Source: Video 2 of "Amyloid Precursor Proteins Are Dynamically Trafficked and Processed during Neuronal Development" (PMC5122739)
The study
The authors examine where APPL, the only insect relative of the Amyloid Precursor Protein, and its cleavage fragments are located in developing and adult neurons of Manduca and Drosophila.

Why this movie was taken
It is live imaging of a small cluster of Drosophila CNS neurons in primary culture, expressing double-tagged APPL in neurons (elav-GAL4). Age is given as 8 days in vitro in the movie caption but 4 days in the matching figure. GFP on the N-terminal end is green; mRFP on the C-terminal end is red. Green alone reports N-terminal fragments, red alone C-terminal fragments, and overlap (yellow here; the caption says white) full-length protein. Single merged panel; 120 frames. No clock or scale bar is visible; the methods give one image every 2 s and the figure legend 1 frame/s, so timing is uncertain.

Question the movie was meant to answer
How are the differently coloured signals distributed in these older cultured neurons, and do they change position over time?

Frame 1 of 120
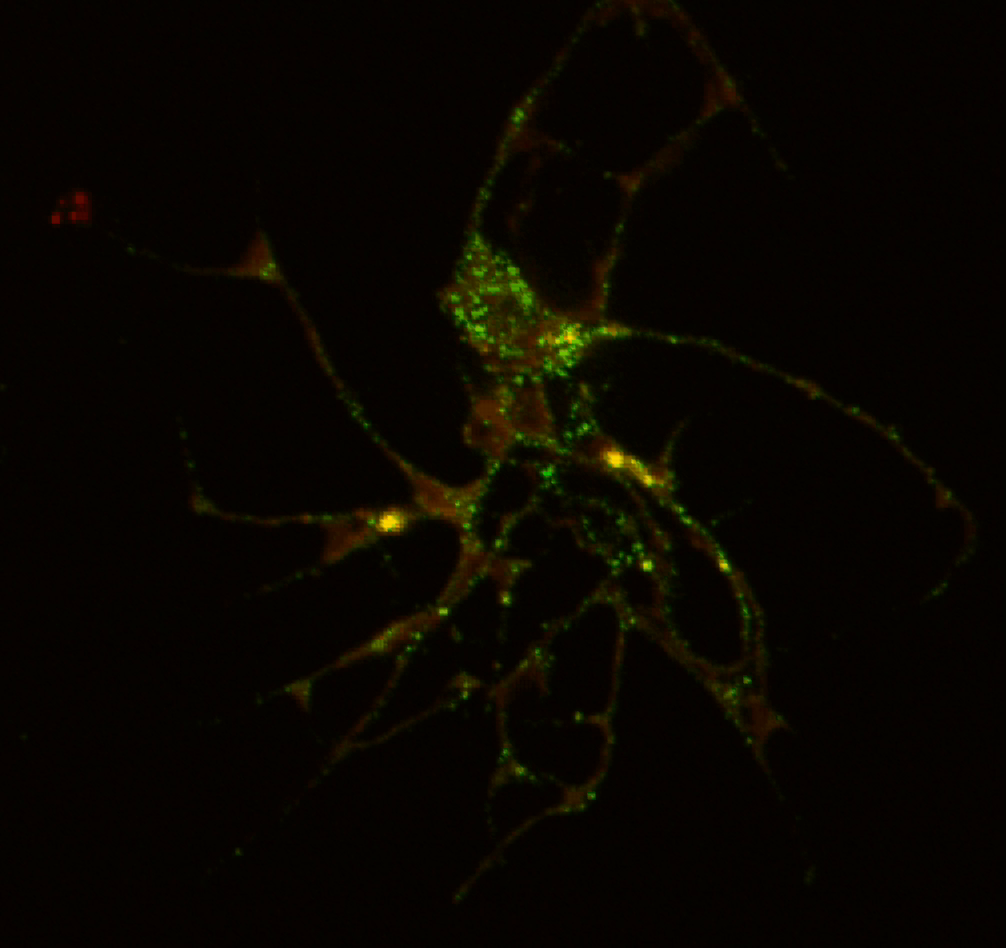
These are Drosophila central neurons in culture, a few clustered cell bodies sending out branched neurites, and they express APPL with GFP on its extracellular N-terminal end and mRFP on its cytoplasmic C-terminal end. APPL is a single-pass membrane protein. From other work, it passes through the ER and Golgi, secretases cut it to free the ectodomain from a membrane-bound C-terminal stub, and kinesin motors carry APP-family cargo along axonal microtubules. The movie asks whether the two ends still travel together.

Already, much of the APPL appears to have been cut and its halves sorted apart. GFP-only puncta pack the largest cell body and dot the neurites, as expected if N-terminal fragments sit in vesicles. The mRFP is smoother, filling the smaller somata, neurite shafts and flared branch points, which fits C-terminal fragments spread along membranes or in the cytoplasm. Both tags coincide in a few bright neurite accumulations and beside the large soma; these probably hold full-length APPL, though fragments crowded together would look the same. Slow mRFP maturation could also leave new, intact protein GFP-only, and acid quenching of GFP could leave intact protein mRFP-only. One frame cannot show which puncta are moving.

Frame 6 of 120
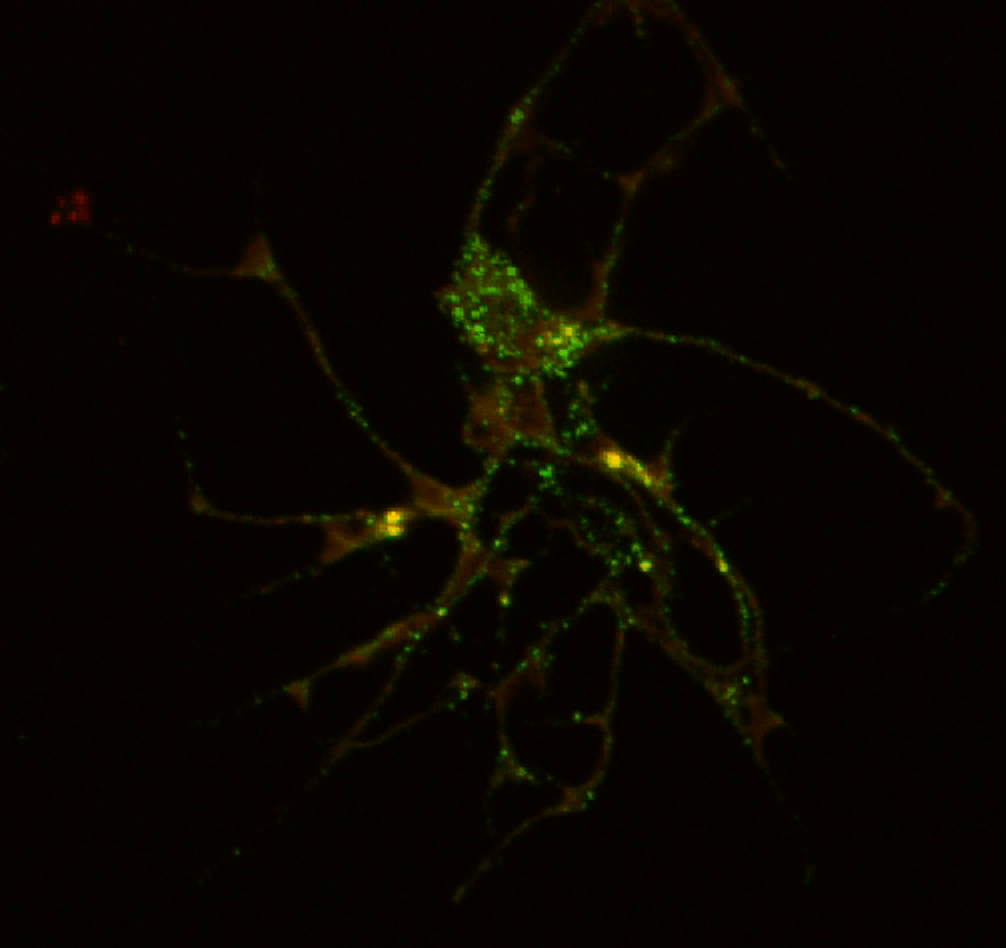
The neurons hold their shape over these roughly 5 to 10 seconds while the APPL-carrying membranes inside them shift. The clearest change is in the double-tagged accumulation beside the flared branch point. It begins as one compact mass, broadens, and ends as two adjoining bright lobes, both still carrying GFP and mRFP. This suggests a cluster of separate organelles rather than one solid aggregate, probably rearranged by short motor-driven movements, although a slight focus change could also reveal two overlapping bodies. Neither lobe leaves along the neurite, so this is local rearrangement, not delivery.

The other large accumulation, below the somata, stays in place, as expected if such sites are holding or sorting points. GFP-only puncta in the large soma shuffle slightly but are too crowded to follow individually, and I see no clear long-distance run in the neurites. The smoother mRFP keeps its distribution, so the separation of the two ends looks stable on this timescale.

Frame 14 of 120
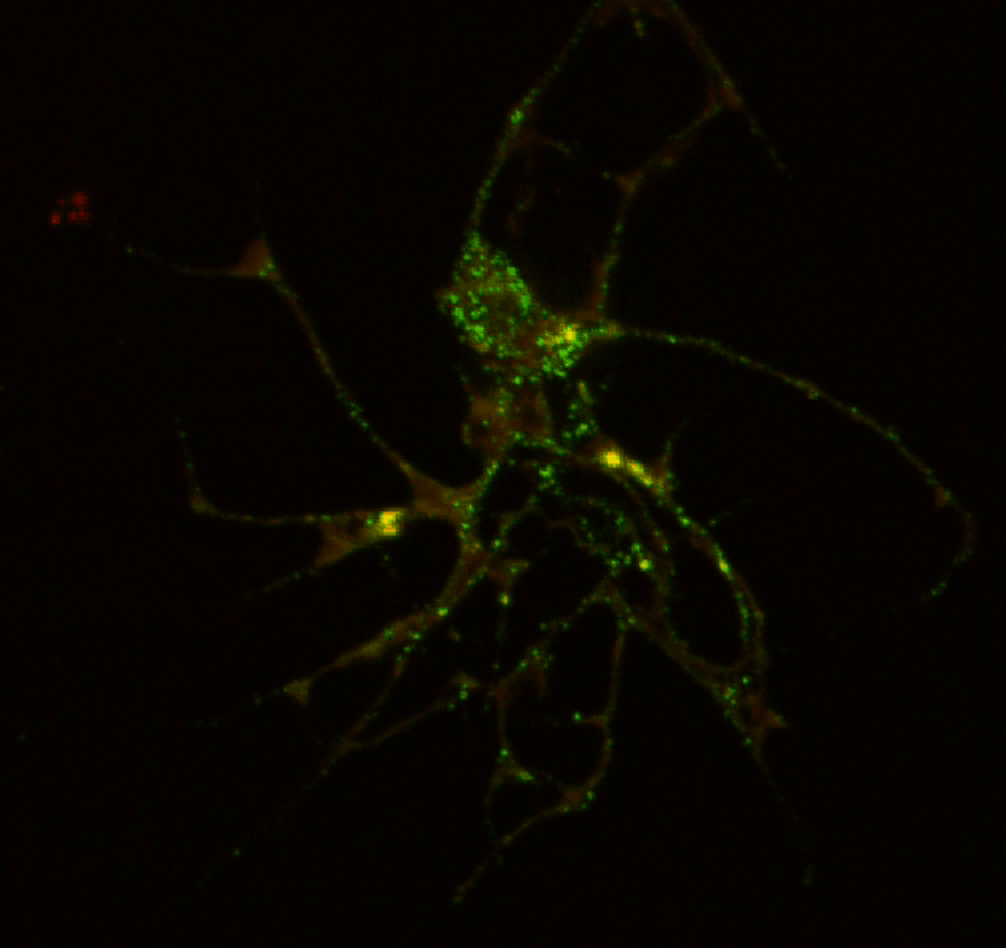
The double-tagged accumulation by the flared branch point keeps rearranging without dispersing. Its two lobes close into one compact mass within a few frames, stay together for several more, then become uneven and notched again, while the whole group shifts very slightly away from the somata. This coming and going supports a loose cluster of organelles jostling within the neurite. They are probably tethered, or pulled by opposing kinesin and dynein motors, though tumbling of one irregular body or slight refocusing could look similar. Since the lobes come back together, their earlier separation was not a lasting split. GFP and mRFP move together throughout, as expected for intact APPL or for both fragments held in the same compartments.

The accumulation below the somata stays anchored, its bright core followed by a trail of double-tagged material along the neurite. Most GFP-only puncta in the neurites hold their places, so much of this N-terminal pool appears parked rather than in transit over these seconds.

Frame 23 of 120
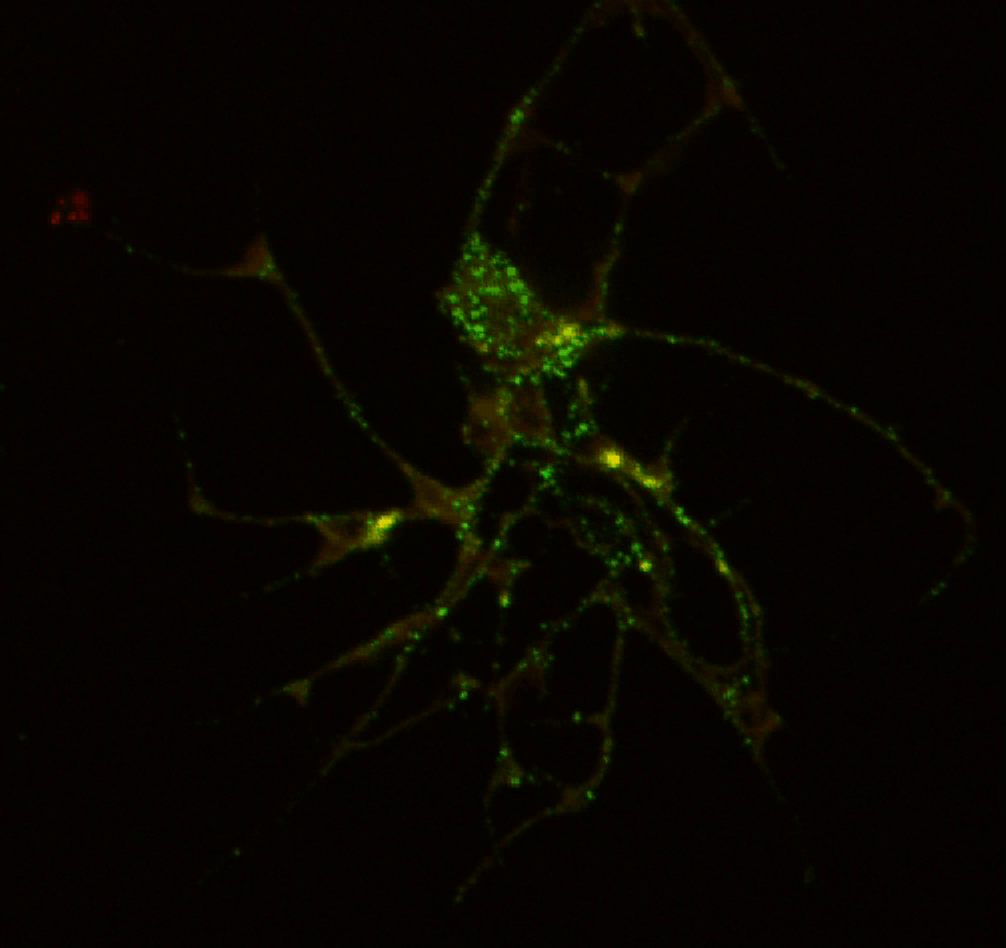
The accumulation by the flared branch point now goes beyond jostling in place, as its APPL-carrying membranes stretch out along the neurite. It stays compact at first and edges slightly away from the somata. Within the last few frames it draws out into an oblique streak reaching into the neighbouring widening, while its bright core dims. GFP and mRFP extend together. Motors are probably pulling part of a loosely tethered organelle cluster, or drawing a membrane tubule from it, although rotation or a focus change could contribute.

At the accumulation below the somata, the core holds still, but the trail thins near it and gathers farther along the neurite, suggesting a short outward shift of mobile material.

Not all GFP-rich cargo is parked. In the long neurite that ends in a distal swelling, a bright spot slips back outward into the swelling over about three frames. A fainter carrier then leaves the swelling and is heading toward the somata as the interval ends. Most other neurite puncta hold their places.

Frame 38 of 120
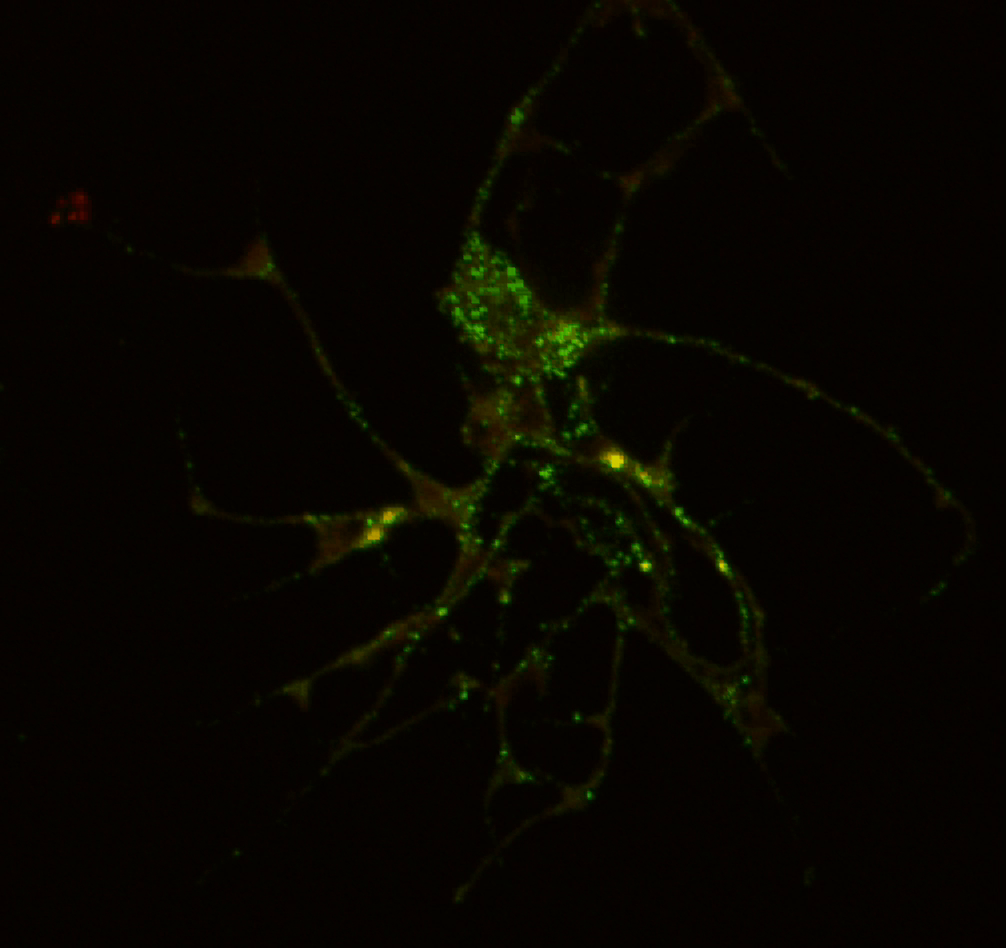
A neurite now carries APPL over a long distance. A small GFP-rich carrier, with at most weak mRFP, runs from the distal swelling of a long neurite almost to its proximal junction, about two cell-body lengths in some 8 to 16 seconds, without an obvious stop. APPL vesicles also move toward the soma in adult fly giant fibre axons (PMC6640005). In maturing cultured Drosophila axons microtubules become plus-end-out (PMC4739764), so dynein is the likely motor if this neurite is an axon. This shows that the tracks work, although most neurite puncta stay parked.

Beside the flared branch point, the stretched cluster notches and becomes two oblique lobes within the first few frames. They remain distinct, though closely apposed, for the next 11 to 22 seconds, which favours separate organelles, or one dividing, over a single tumbling aggregate. Both keep both tags; a brief mRFP-rich look at the end is too short to infer cleavage.

The patch where the neurite leaves the largest soma loses most of its mRFP over the last three frames. Below the somata the core stays anchored while its outlying material spreads out again.

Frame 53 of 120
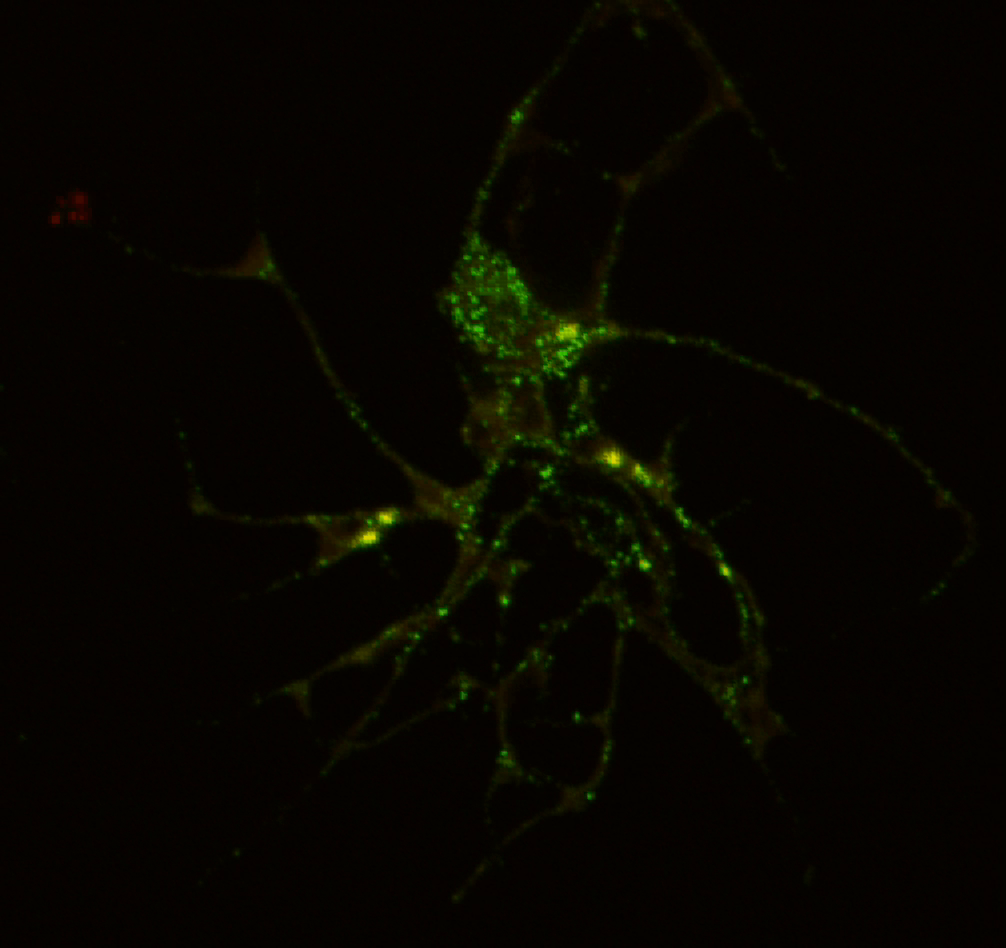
The neurons release small APPL carriers from places where the cargo had been held. Beside the flared branch point, the outer of the two bodies lengthens away from the somata. A small bright punctum then emerges along that side, runs to the far corner of the flare within about four frames, and fades. It probably budded or was pulled from the body, although a vesicle that was hidden behind it could look the same. In the long neurite that carried inward traffic, a faint carrier with both tags leaves a parked spot near the junction and creeps outward, much more slowly than the inward run.

Where its neurite leaves the soma, the largest neuron regains the double-tagged patch almost at once, and the patch ends brighter and more compact, roughly 15 to 30 seconds later. Its mRFP had been missing for only about three frames, so this is existing membrane regathering or returning to focus, not new synthesis. Below the somata the core stays anchored, with double-tagged material regathering just beyond it.

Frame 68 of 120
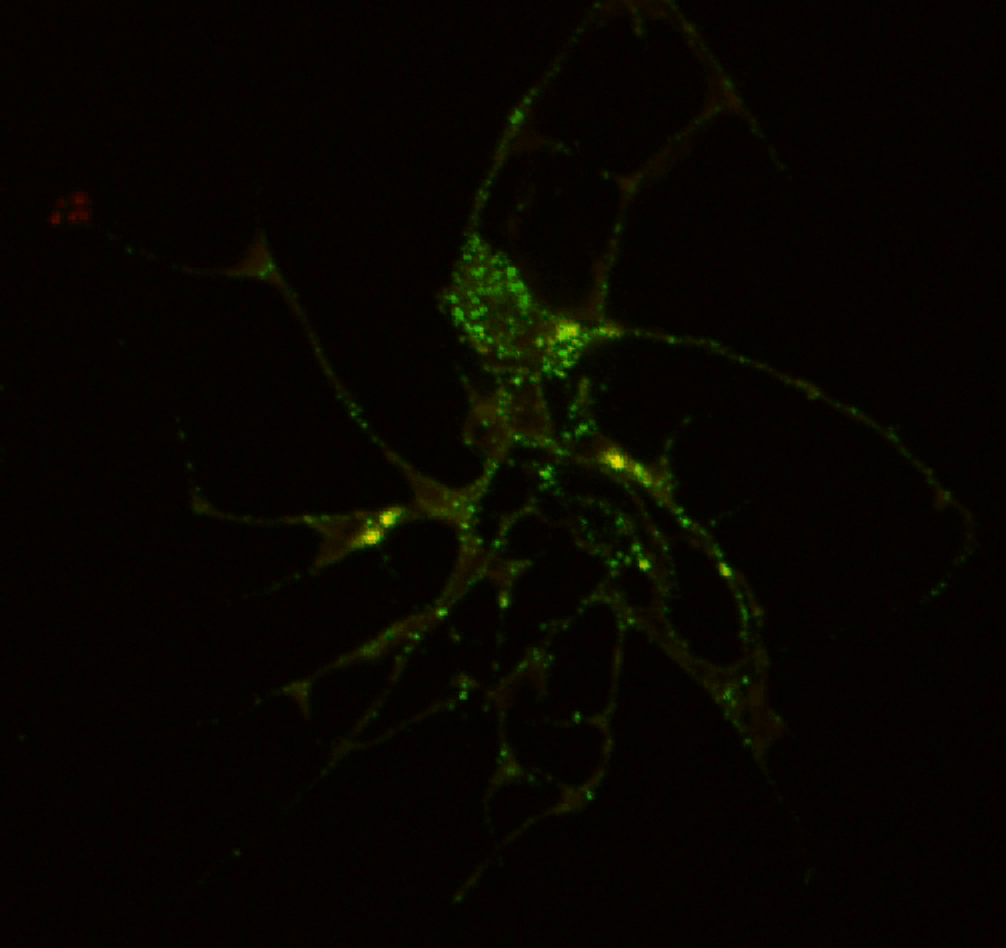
The neurons keep their double-tagged APPL in the same three stores over roughly 15 to 30 seconds, while a small carrier explores the long neurite and comes back. That carrier goes on creeping outward to about half a cell-body length from the spot it left, then returns most of the way in only two or three frames. Slow outward and fast inward movement of one cargo fits competition between opposing motors, or a switch between them.

By the flared branch point, the two bodies stay distinct almost throughout and keep the same spacing. The outer one loses its outward extension, so that stretch was not the departure of the whole body. This supports a paired, tethered cluster of organelles.

Where the neurite leaves the largest soma, the patch persists but its outline varies, and some double-tagged signal reaches the neurite base. That could be membrane entering the neurite, though focus may explain it. Below the somata, the core creeps very slightly outward and its gap to the trailing material narrows, probably as membranes redistribute within the store.

Most GFP-only puncta stay parked, and I see no separation of the two tags.

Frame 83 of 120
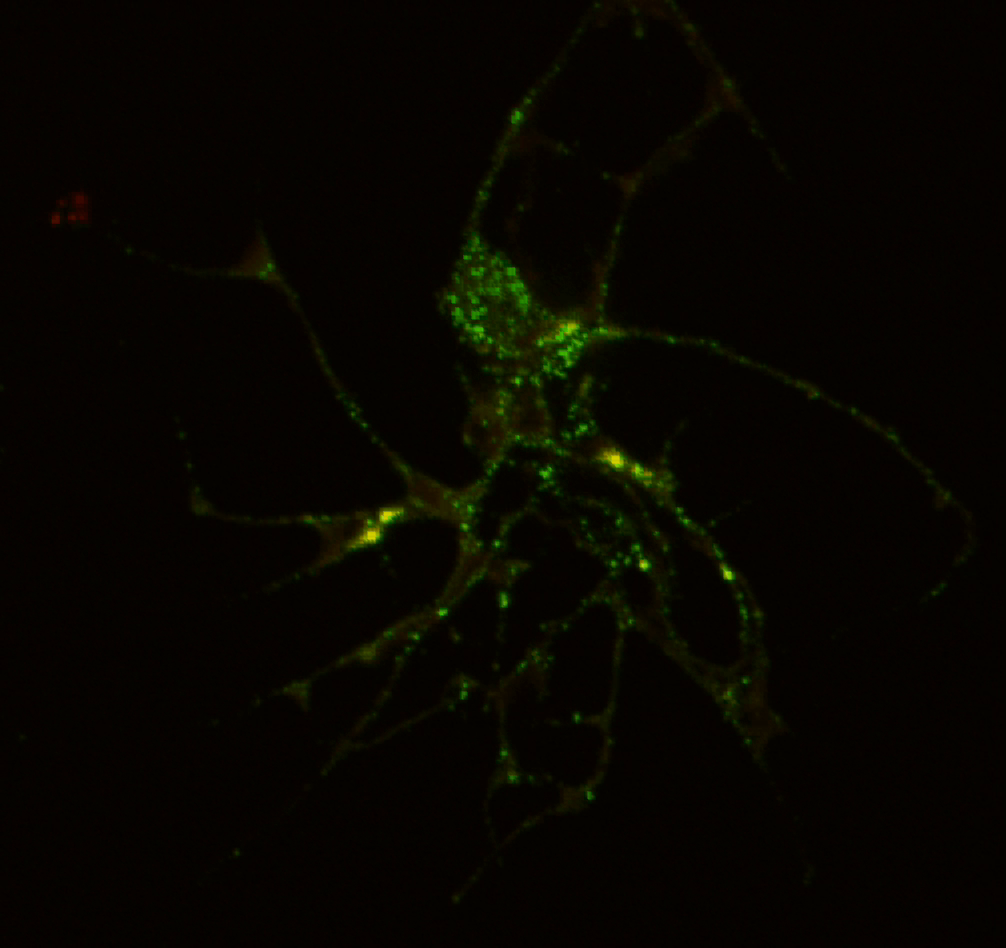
A parked APPL punctum in a lower neurite gives off a smaller carrier. A faint body separates from the bright GFP-rich punctum, moves toward the somata by almost half a cell-body length over about five frames, and then lingers there. The punctum nudges the same way and drops back, so a tether probably holds it while part of its cargo, or a neighbour hidden beside it, is pulled off by a motor. Near the end of another neurite, faint cargo also moves steadily toward the somata.

The paired bodies by the flared branch point keep both tags and end almost bridged, still tethered as a pair. At the largest neuron's exit, the double-tagged patch thins to a narrow band along the soma's edge but dims only modestly once general mRFP fading is allowed for, so a change in shape or focus explains it as well as dispersal does. Below the somata, the core elongates and blends further into its trail.

Farther out in the same lower neurite, a diffuse signal draws into a compact spot that is mRFP-rich in isolated frames. Cargo moving between the two channels' exposures could produce that mismatch. Most GFP-only puncta stay parked.

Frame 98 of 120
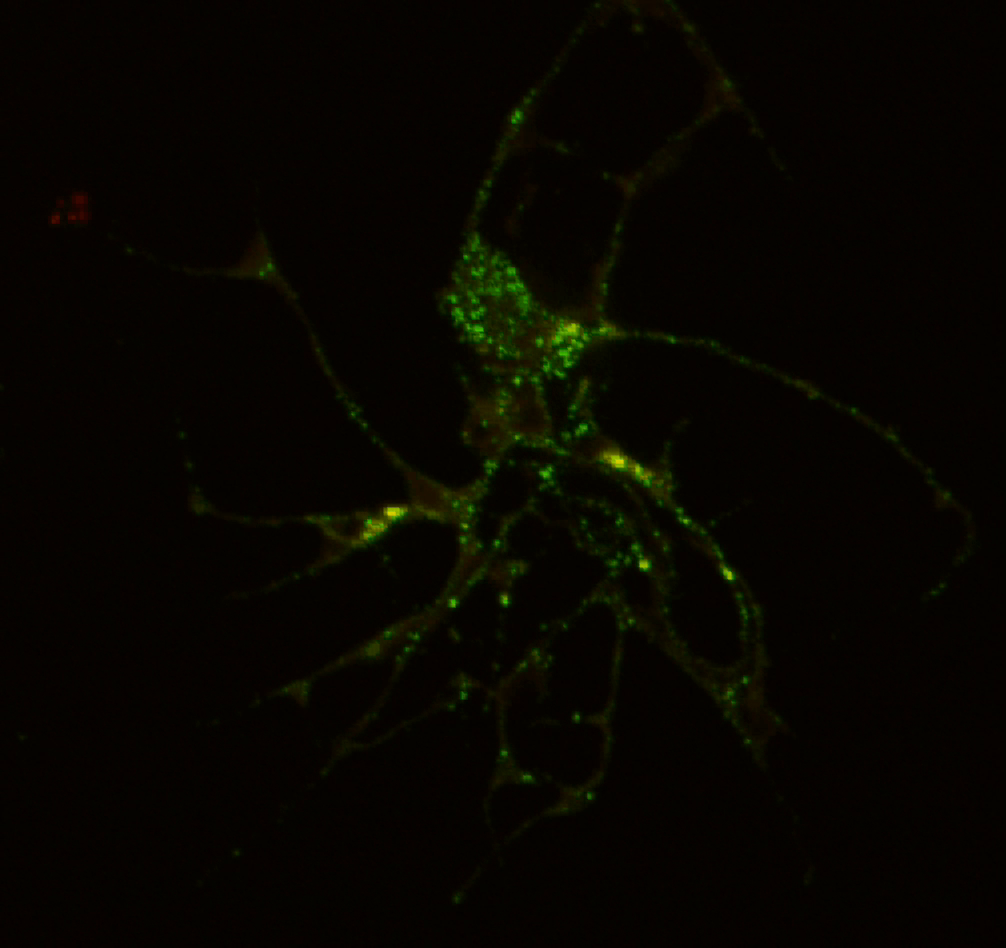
The neuron shifts and then loosens its paired APPL stores by the flared branch point. Both bodies first move together toward the somata by nearly half the distance between them, as expected if they share a track or tether; the neurites do not move with them. Near the end the outer one dims and breaks into weaker grains, still with both tags, while the inner one stays bright and lengthens. The outer body was probably a cluster of smaller membrane carriers spreading within the neurite widening, though some could have left the focal plane; I see no bright cargo depart.

In a lower neurite, the faint carrier that had moved ahead of the GFP-dominant punctum comes back beside it. The punctum itself then steps toward the somata over about six frames and stops. This fits a brief dynein-driven run, or kinesin if the microtubules there run the other way. The neighbouring faint spot turns mRFP-rich only momentarily, which weakens the case for C-terminal-fragment cargo.

At the soma exit, double-tagged signal regathers into a small patch. Below the somata, the core continues blending into its trail.

